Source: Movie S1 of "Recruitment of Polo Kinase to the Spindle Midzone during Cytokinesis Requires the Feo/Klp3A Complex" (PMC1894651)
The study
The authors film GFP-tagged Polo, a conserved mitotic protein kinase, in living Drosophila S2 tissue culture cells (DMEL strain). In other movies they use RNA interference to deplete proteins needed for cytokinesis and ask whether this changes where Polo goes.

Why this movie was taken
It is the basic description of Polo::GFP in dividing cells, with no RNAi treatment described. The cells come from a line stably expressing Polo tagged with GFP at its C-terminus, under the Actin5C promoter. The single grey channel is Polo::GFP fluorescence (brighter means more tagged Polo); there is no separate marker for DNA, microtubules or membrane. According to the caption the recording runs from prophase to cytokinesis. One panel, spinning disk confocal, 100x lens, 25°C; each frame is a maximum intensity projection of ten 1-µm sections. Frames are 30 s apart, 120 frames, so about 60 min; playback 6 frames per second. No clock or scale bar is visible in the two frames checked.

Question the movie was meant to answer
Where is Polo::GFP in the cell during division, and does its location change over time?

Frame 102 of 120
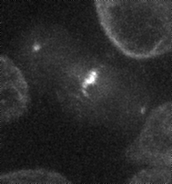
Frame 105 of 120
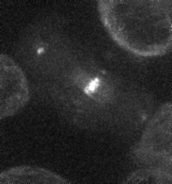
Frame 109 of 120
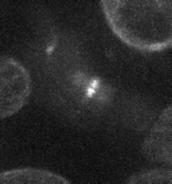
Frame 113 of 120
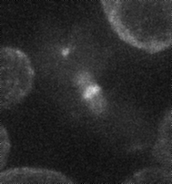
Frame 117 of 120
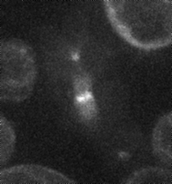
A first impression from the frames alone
One centrosome closes in on the midzone while its partner stays far away. Seen: at frames 99-105 the two centrosomes are about equally far from the plate. By rough measurement on the sheets, one then approaches through frames 109, 113, 117 and 120 to about 60% of its earlier distance. The other, when visible again at 117-120, is as far away as before or slightly farther, so the pole-plate-pole line becomes bent and lopsided. The notes give this as small steps and explain it as both daughters relaxing, but the accumulated difference is large. Established: in some cultured mammalian cells a centriole moves toward the bridge late in division. Inference: the two centrosomes may be under different forces, or may differ in age. One daughter rolling in depth would also shorten only one projected distance.

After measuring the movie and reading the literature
One centrosome approaches the dividing cell's midzone first
In one dividing fly cell, one centrosome moves back towards the structure between the two daughters while the other stays far away and partly out of focus; in the one comparable control cell both move in nearly together, so the lopsidedness seen here may be only a matter of timing, crowding or depth.

What cannot be tested comes first: there are no z-stacks, no membrane or microtubule marker and no frames after 120, so whether the asymmetry is real in 3D, and whether the second centrosome follows, stays open.

What is seen, in one cell: after furrowing, one centrosome stays 59-64.5 px from Polo's midzone plate to frame 106, then closes to 37.6 px at frame 120, a 41% fall (about 7.5 to 4.4 µm), in 13 of 14 frame steps. The partner is about 60 px away through frame 108, fades nearly to background at 111-115, and reappears at 70 px, with 64 px at the end. The pole-plate-pole line bends to about 155°. The first reader's description is right.

Depth is the main worry. The partner's dimming and recovery suggest that it left the imaged depth just when the other moved. Tilt alone would need about 53° to explain the approach. The Polo-lit central spindle did not shorten (40-42 to 47-49 px), but Polo was spreading along it, so this argues against tilt without excluding it. The plate also rotated by about 47° and a neighbour abuts the second daughter.

In the one comparable control, S2, both centrosomes move in together, from 54-57 px to about 30 px in three minutes; one reaches 15 px while the other holds at 33. The upper one later goes out to 66 px; the lower goes only to 47 and returns to 35. So sustained one-sided approach occurs in 0 of 1 control and inward movement in 3 of 4 control centrosomes. Poles also draw together in the klp3A cell (156 to 81 px) and, without a furrow, in the pav cell (126 to 72 px), but not in the feo cell (104 to 108 px). The feo cell, and S1's slower pace and longer lag than S2, go against a uniform programme.

The best reading, about 55%, is ordinary late inward movement with one daughter delayed, hindered or out of depth. The cause is untested. Unequal centrosomes remain possible but nothing here supports centriole age.

The paper pictures the state without remark in the passages read: Figure 1 at 14:00 shows only the near centrosome, Figure 2 control at 11:00 shows both beside the midzone. The nearest opened paper, PMC2893098, reports centrioles visiting the bridge in mammalian cells, commonly from one daughter (10/22 against 2/22 from both) and less in crowded cultures. What is left is a fly example of a known kind, one-sided in one cell. Tracking both centrosomes in the original stacks of the 14 cells the authors timed would settle it.

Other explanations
1) Depth and projection: daughters roll or tilt. About 20% as the main cause. For: B's loss and return of signal; projections only; the spindle ruler is imperfect. Against: a whole-cell tilt should shorten both arms, yet B's projected arm did not shorten; B's true distance is at least its projected one; A stays bright. 2) Bridge bending and crowding: the plate rotates by about 47° from 105 to 119 and B's daughter abuts a neighbour. About 15% as sole explanation; it likely contributes to the bend, but A also closes along the spindle axis. 3) Intrinsic difference between the centrosomes (age, unequal force): about 8%. For: mammalian precedent for one-daughter movement. Against: no age marker, 1 cell, and near-synchronous movement in the 1 control. 4) Mistracking: about 2%; A is unambiguous and B is clear up to 108 and at 117-120.

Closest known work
PMC2893098 (opened) is nearest: centriole movements in HeLa, MCF 10A and KP-7.7 cells during cytokinesis. Same: movement towards the intercellular bridge, often from one daughter only (centrin1-EGFP HeLa 10/22 one daughter, 2/22 both; HeLa 5/16 and 3/16), rarer in dense cultures. It summarises Piel et al. (90% of HeLa; not opened). Differs: mammalian, separated centrioles, imaged every 10 min. Left as new: only that a Polo-positive centrosome does this in fly cultured cells within 16 min of anaphase, one-sidedly in 1 cell. PMC3080273 (opened by passages): S2 anaphase B; the passages read do not describe post-furrow return. PMC7433902 (search result only): Polo and centriole asymmetry in fly neuroblasts, not telophase. PMC1894651 is the source.

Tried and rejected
Centriole age: untestable, no marker. Pure foreshortening: judged unlikely, not excluded, because the spindle ruler grows as Polo spreads. Feo-dependence: 1 feo cell with steady pole-to-pole distance (104, 103, 106, 104, 108 px at frames 16, 24, 36, 48, 52); not claimed. klp3A: poles come together (156 to 81 px), but the spindle bends and the midzone is not marked, so pole-to-midzone distance was not measured. pav: poles come together without a furrow (126 px at 20, 119 at 38, 72 at 56), in a cell that cannot be compared for plate distance. S2 outward trip is incomplete for the lower centrosome (28 px at 66, 47 at 84, 35 at 88). B at 111-115 not relied on. Searches for a fly report found none, weak because titles and abstracts only.

